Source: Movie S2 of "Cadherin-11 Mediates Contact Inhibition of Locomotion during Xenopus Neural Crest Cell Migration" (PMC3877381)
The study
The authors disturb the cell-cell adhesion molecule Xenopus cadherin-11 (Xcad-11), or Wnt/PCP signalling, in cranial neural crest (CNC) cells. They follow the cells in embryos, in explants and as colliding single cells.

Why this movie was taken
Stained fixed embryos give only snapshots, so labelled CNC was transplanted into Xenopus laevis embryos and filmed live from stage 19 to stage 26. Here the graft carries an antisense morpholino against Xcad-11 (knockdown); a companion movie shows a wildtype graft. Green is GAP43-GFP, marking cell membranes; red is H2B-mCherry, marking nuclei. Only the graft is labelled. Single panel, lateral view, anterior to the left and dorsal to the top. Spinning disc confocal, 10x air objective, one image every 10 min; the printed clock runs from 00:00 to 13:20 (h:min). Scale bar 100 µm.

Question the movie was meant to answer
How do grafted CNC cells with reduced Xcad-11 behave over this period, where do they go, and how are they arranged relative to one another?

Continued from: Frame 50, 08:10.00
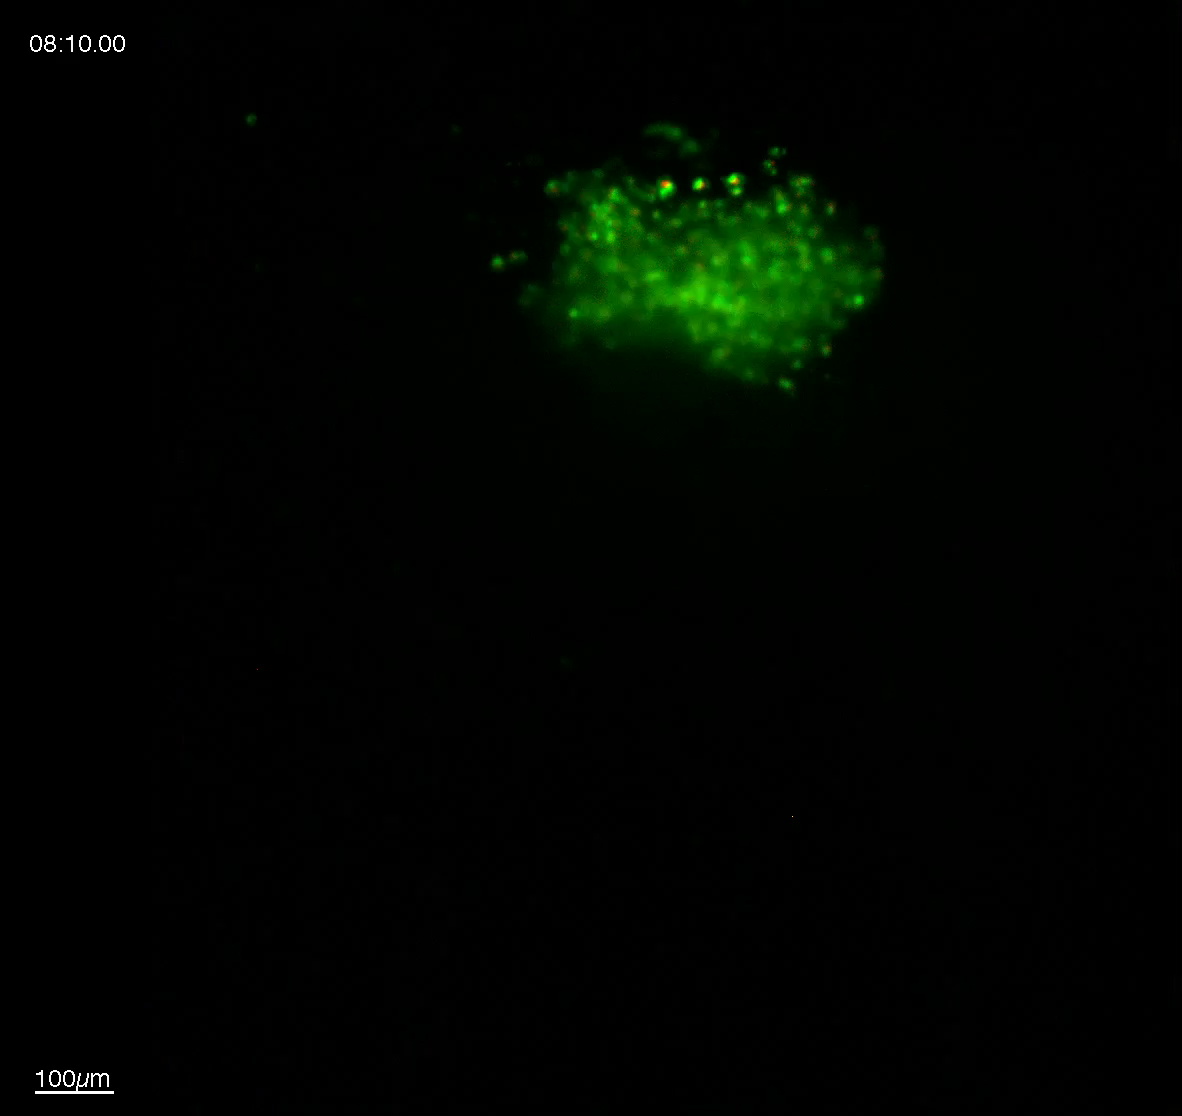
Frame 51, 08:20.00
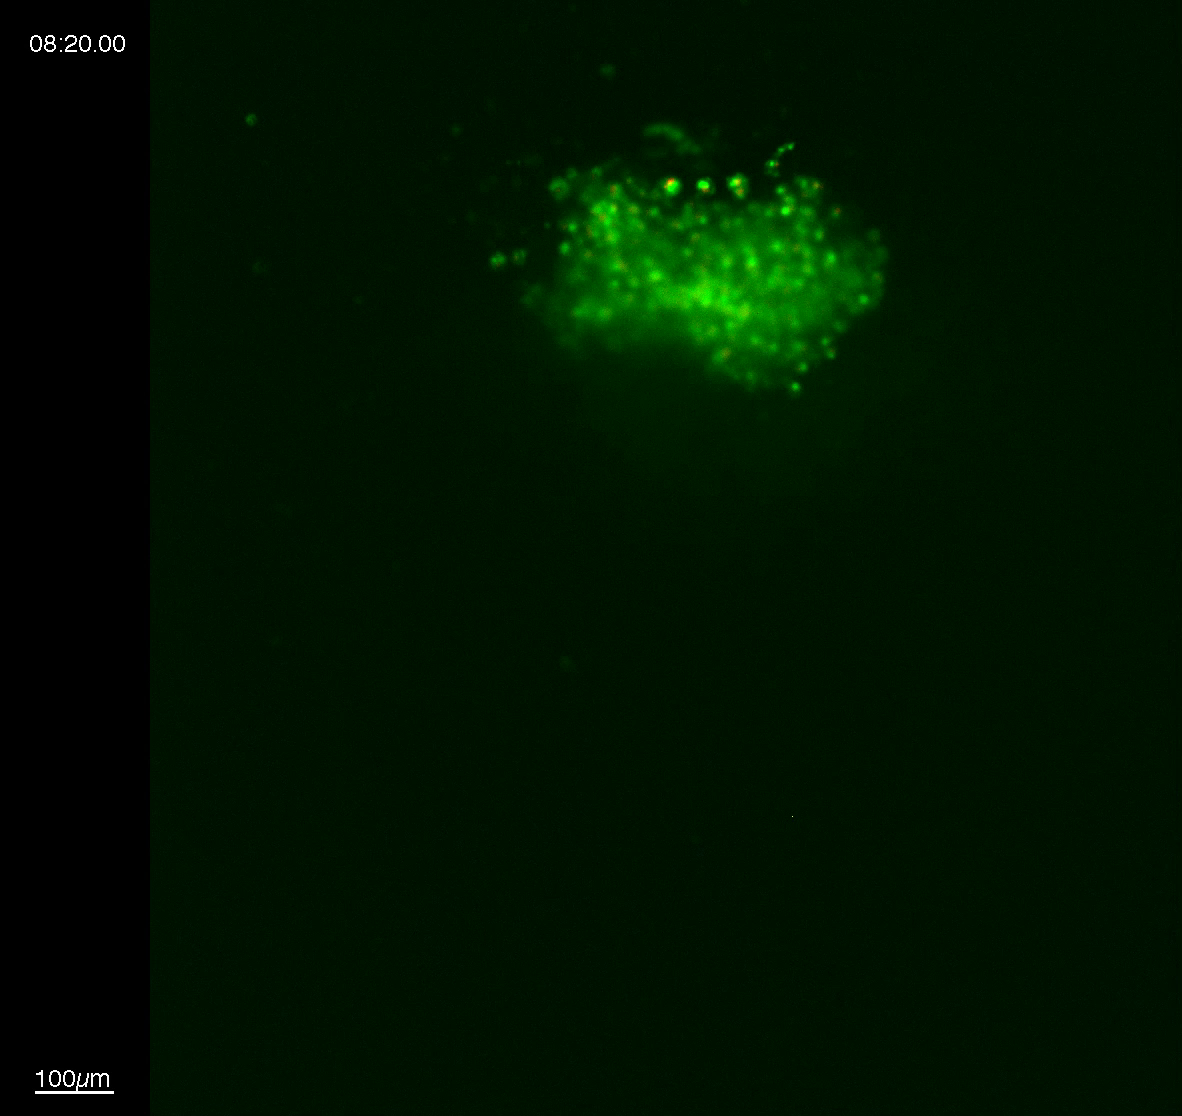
The knockdown graft keeps creeping posteriorly as a cohesive sheet, and no stream forms in these ten minutes. The posterior margin, the ventral edge cells and the three rounded dorsal cells all move about 5–8 µm posteriorly, while the membrane arc above them and the anterior-ventral pair barely move. This graded displacement again fits gentle stretching of host tissue along the head axis better than independent crawling.

The lead cell moves about 10 µm posteriorly and slightly ventrally, only a few micrometres more than the neighbours it trails behind it, so it has not clearly resumed its own migration. An anterior-dorsal edge cell shifts about 8 µm toward the graft, away from open space.

At the posterior-dorsal corner, GAP43-GFP now resolves into a beaded, curved strand without clear nuclei. It is probably membrane left behind or pulled thin as the sheet moves away, although better focus could contribute. The ventral glow rises with the whole background, so it does not show emigration.

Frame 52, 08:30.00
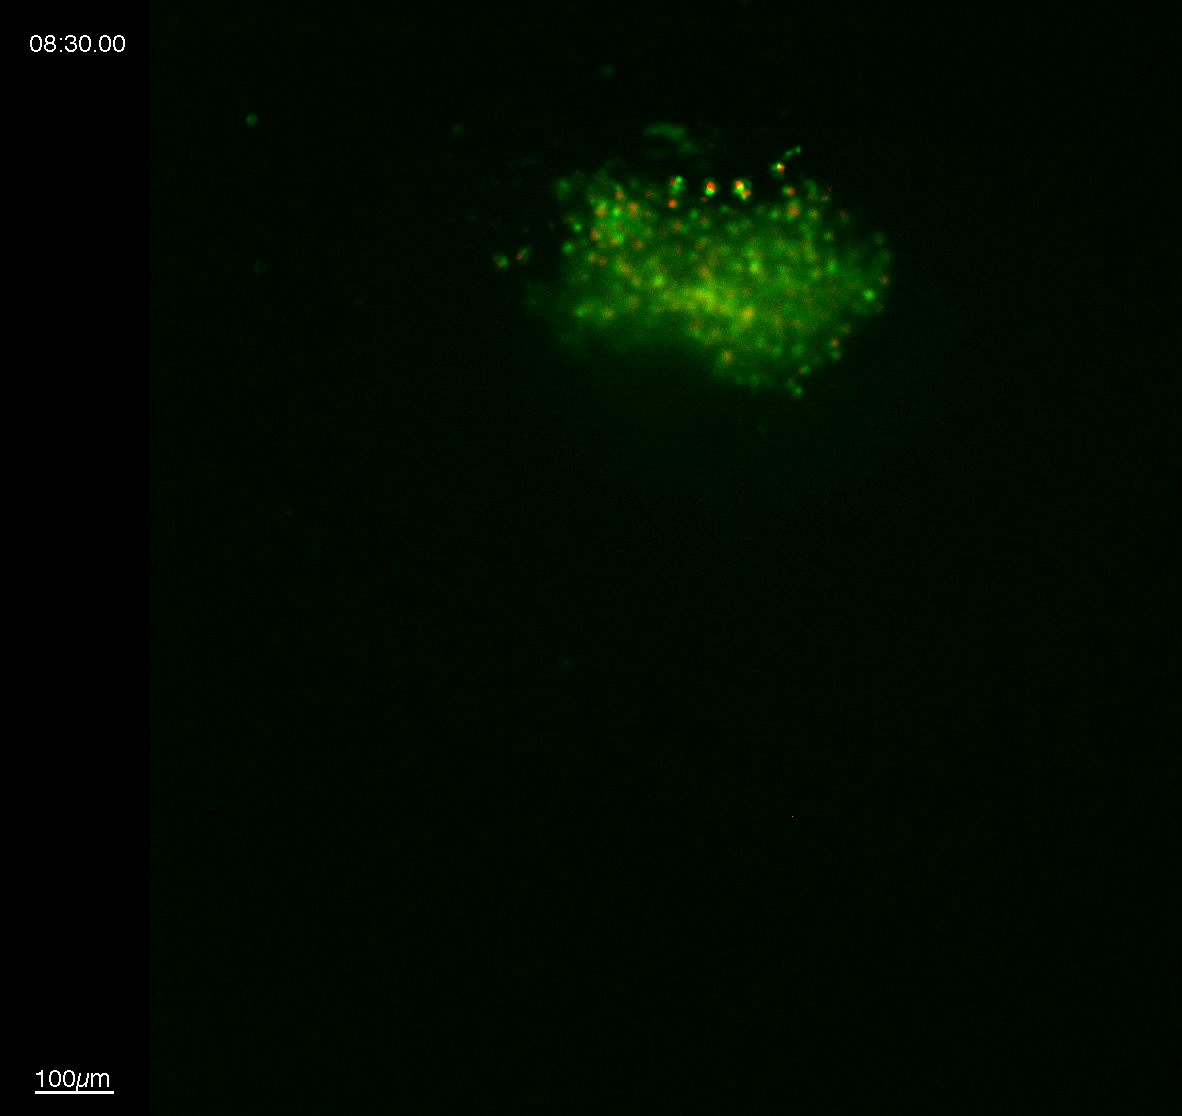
The knockdown graft continues its slow posterior creep as a cohesive sheet, and no stream emerges. The posterior margin, the three rounded dorsal cells and the anterior-ventral pair all shift about 5–9 µm posteriorly, while the membrane arc stays put. The lead cell moves only about 5 µm, no more than its neighbours, so it is being carried with the sheet rather than crawling ahead. Even the detached anterior cells move toward the graft, as expected if stretching host tissue carries them.

The beaded strand at the posterior-dorsal corner needs correcting: H2B-mCherry now marks a nucleus at its base, so it is probably a thin process or retraction fibre of a separate cell. Cell and strand move together about 8 µm posteriorly, so the strand's free end is not visibly anchored and gives no sign of pulling the cell dorsally.

Nuclei brighten across the whole graft, a display or focus change. A faint GAP43-GFP speck ventral to the graft has no visible nucleus and cannot be called an emigrant.

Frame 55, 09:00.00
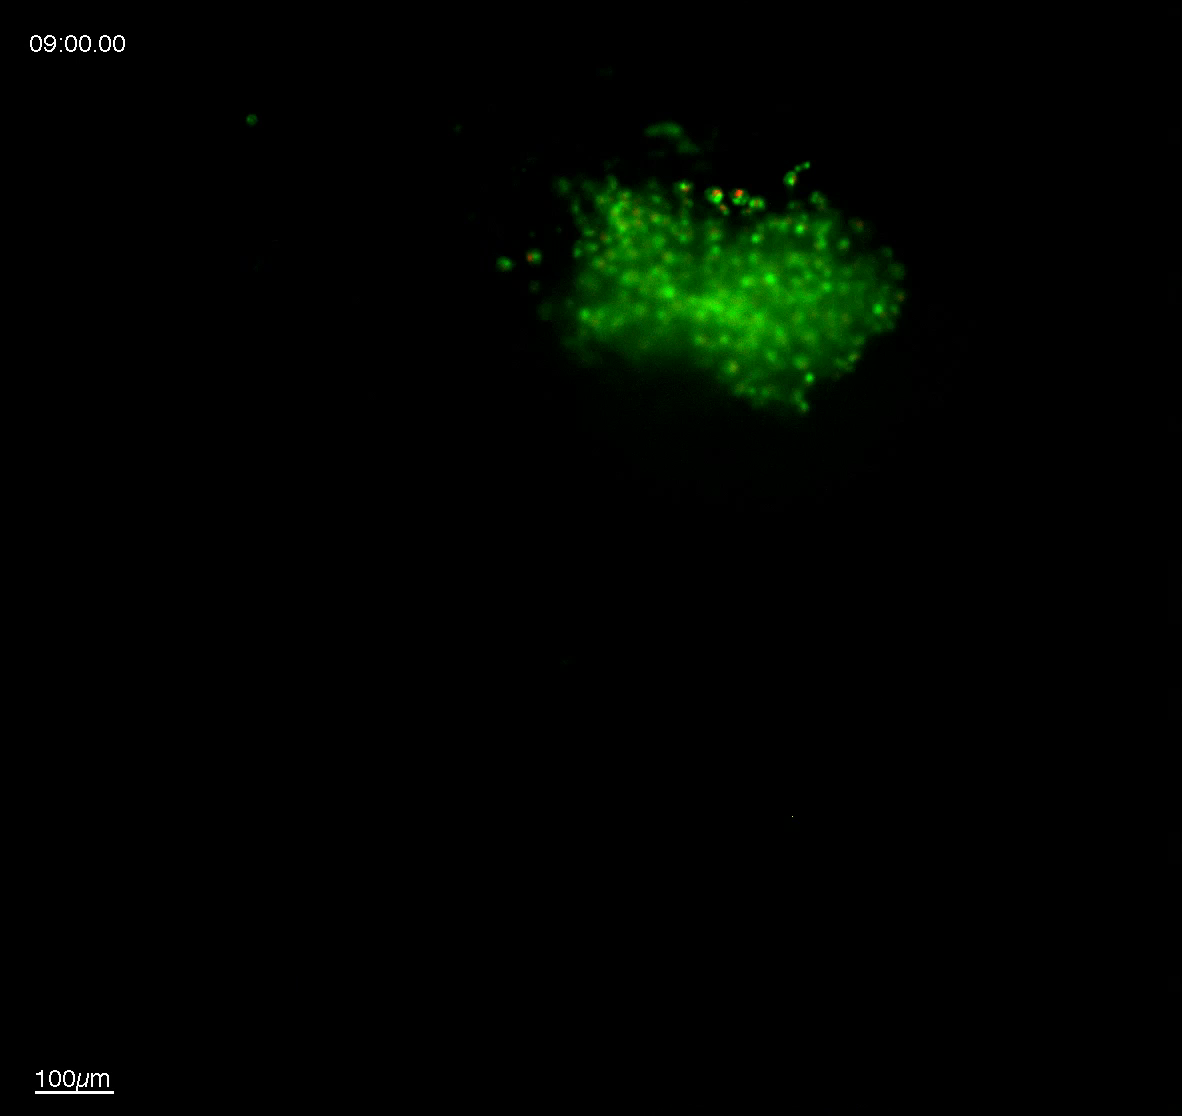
The posterior half of the knockdown graft is now moving ventrally as well as posteriorly, but still as a sheet. Over 30 minutes the lead cell shifts about 23 µm, mostly ventrally, and slows in the last 10 minutes. Attached cells along the ventral and posterior margins move nearly as far in the same direction, so the lead cell gains no ground and remains beside its neighbours. The anterior-ventral corner moves only about 5–7 µm. This gradient fits local host deformation, though slow collective crawling of the posterior half is possible.

Dorsally, the sheet sinks away from the stationary membrane arc, deepening a notch in its margin. The rounded nucleated cells there draw closer together instead of dispersing, possibly because the retreating sheet gathers them. The strand-bearing cell moves about 20 µm and its free tip travels with it, so the strand is not a fixed tether. Anteriorly, the inner detached cell moves about 13 µm toward the graft, the outer only about 5 µm.

H2B-mCherry drops graft-wide in the last 10 minutes, too abruptly to mean nuclear loss. No stream has formed.

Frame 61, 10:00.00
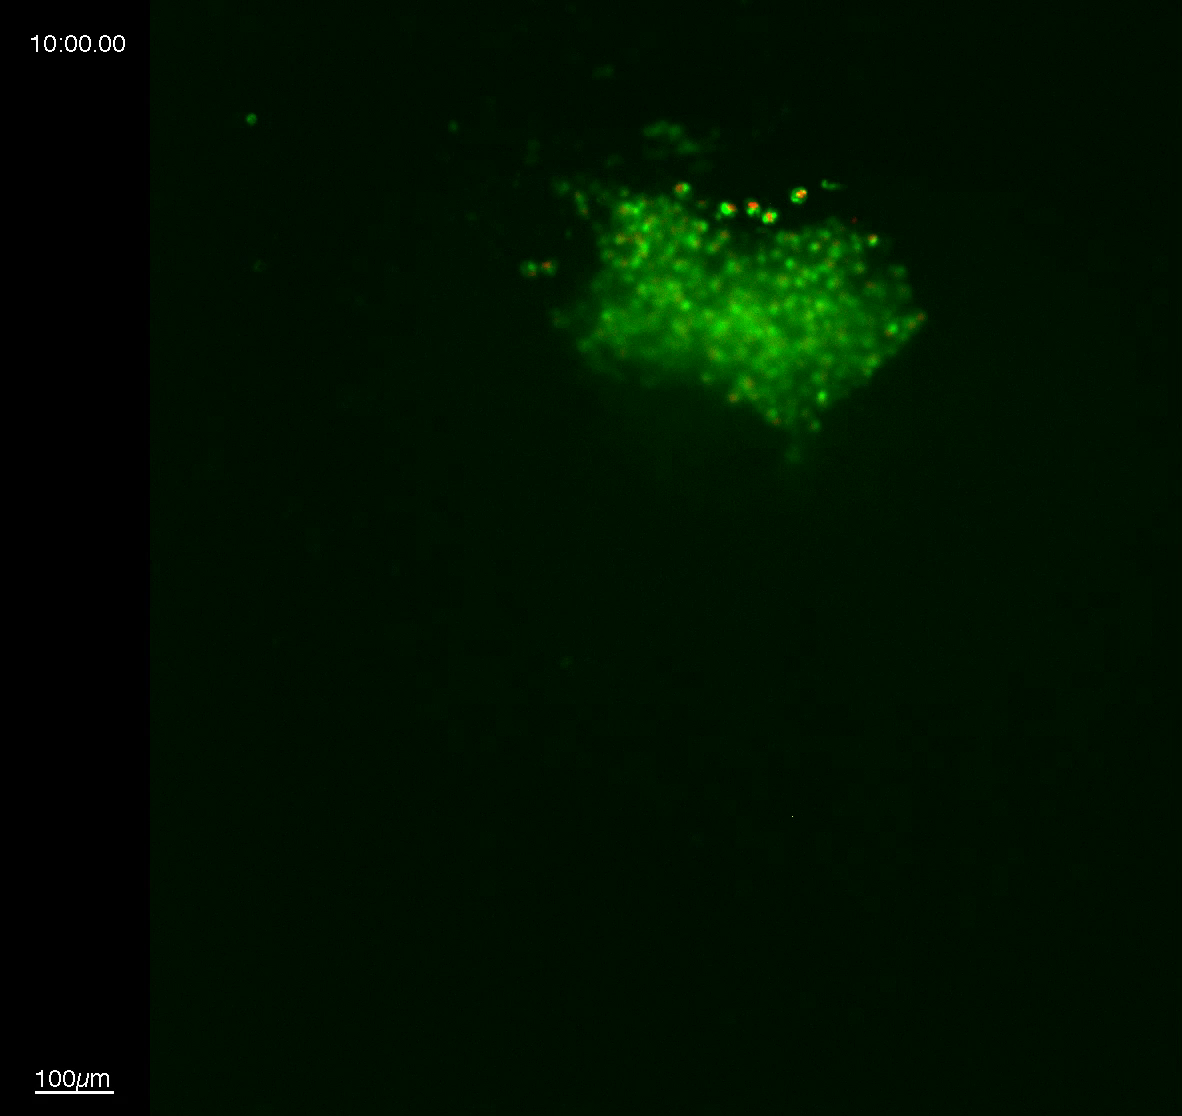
The knockdown graft keeps shifting posteriorly and ventrally as a sheet, and its posterior half is tapering to a point. The posterior margin moves about 35–40 µm over the hour, the lead cell only about 25 µm, so that cell still travels with its attached neighbours. From 09:30, a dim GAP43-GFP patch lies about 35 µm ventral to the lead cell, advancing about 20 µm by 10:00. Having persisted, it may be deeper crest cells emerging beneath the sheet, but without visible nuclei it is not yet a stream.

The anterior-dorsal corner stays put while the sheet pulls away. The two detached anterior cells also move toward the graft, the outer about 30 µm and the inner about 20 µm, closing on each other. Shared host movement explains much of this, but the outer cell's faster approach leaves room for attraction or crawling.

Most rounded dorsal cells shift about 20–25 µm with the sheet. The strand separates from its cell around 09:50, so the earlier retraction fibre was probably loosely attached membrane that has now been shed.

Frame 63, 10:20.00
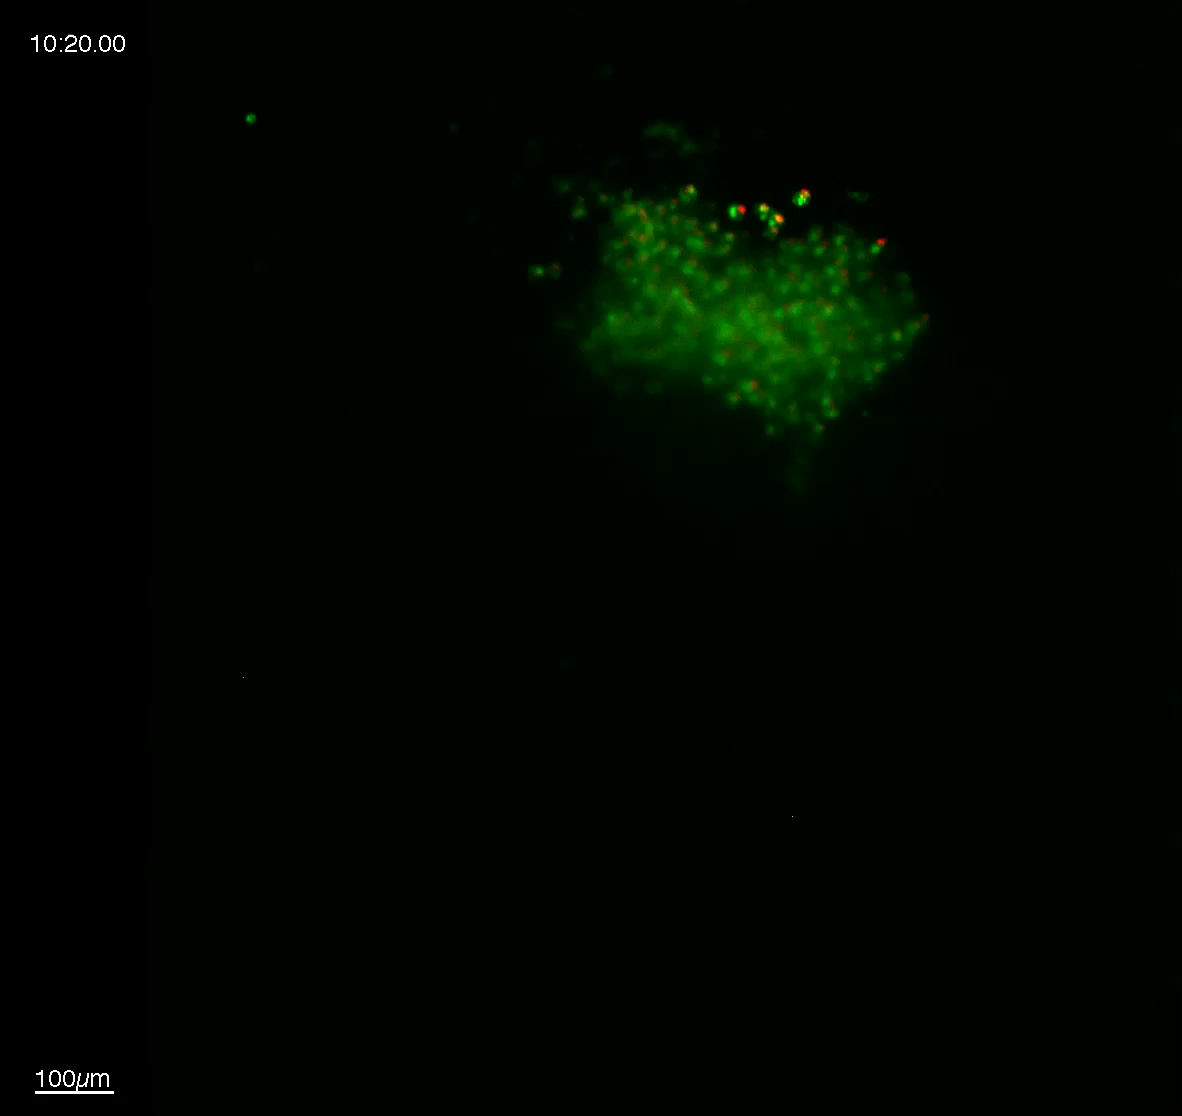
A slender GAP43-GFP process or file of cells is now extending ventrally beneath the posterior half of the graft, the best candidate so far for the start of a stream. The dim patch noted earlier lengthens into a narrow strand whose tip advances about 30–40 µm, mostly in the last 10 minutes, while the nearby lead cell and posterior tip move only about 5 µm. Carriage by the sheet alone therefore cannot explain it. It lengthens even as the display darkens, so brightness is not the cause. Deeper crest cells are probably emerging, but tissue coming into focus remains possible, and no nuclei are resolved.

The rest of the graft stays cohesive. The rounded dorsal cells and detached anterior pair move about 8–15 µm posteriorly, still consistent with shared host movement, and the anterior pair no longer closes on each other, weakening the suggestion of attraction. The released dorsal strand drifts about 35 µm posteriorly and fades, supporting its reading as shed membrane.

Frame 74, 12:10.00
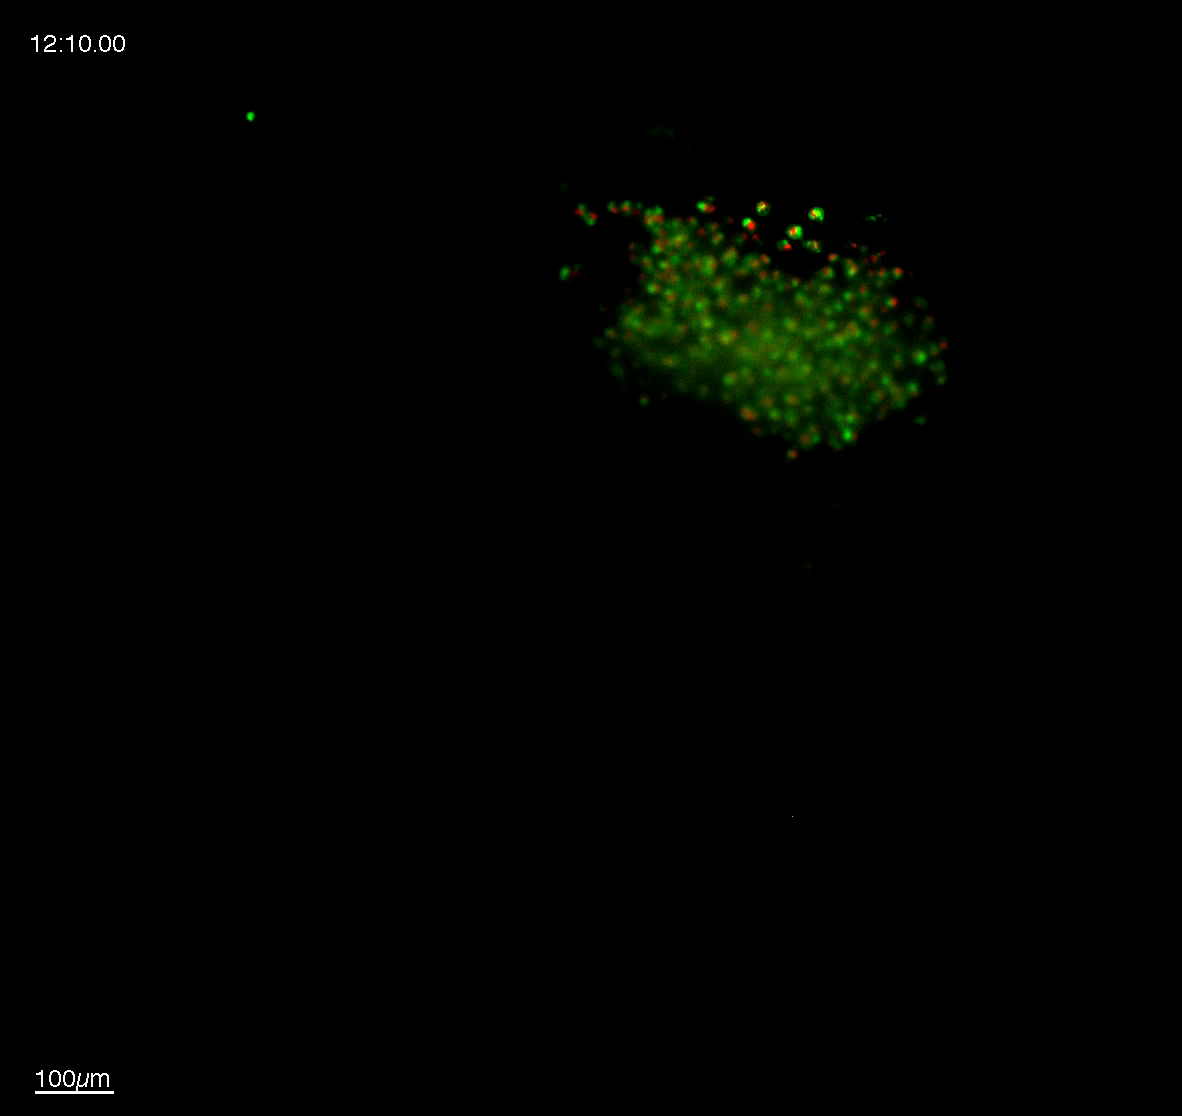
A thin file of crest cells below the graft's posterior half keeps advancing while the main sheet stays compact. The GAP43-GFP strand is hidden whenever the display darkens, but it is clear again at 11:10 and 11:40, longer each time, and by 12:10 its tip lies about 100 µm beyond its 10:20 position. H2B-mCherry nuclei appear in spots along it from 11:40 and in the tip by 12:10, so it contains at least a few whole cells. Only a handful are visible, so it is a sparse file rather than a normal stream.

Part of this advance is shared. Between 10:20 and 10:30 the sheet, the detached dorsal and anterior cells and the strand tip all step roughly 13–19 µm ventrally together, while the dorsal membrane arc and stray specks stay fixed, as expected if the embryo itself shifted. Over the whole interval the posterior and ventral margins move 30–45 µm, so the file gains roughly 65 µm on the sheet, about 0.6 µm per minute, which is compatible with slow crest crawling.

The posterior margin's cells now look more separate, and isolated spots flank the ventral border, though the lost haze exaggerates this loosening. At the anterior-dorsal corner, nucleated cells stay in a row as the sheet sinks away. The outer anterior cell moves about 35 µm toward the graft, the inner about 28 µm. They draw closer again, but neither migrates outward.

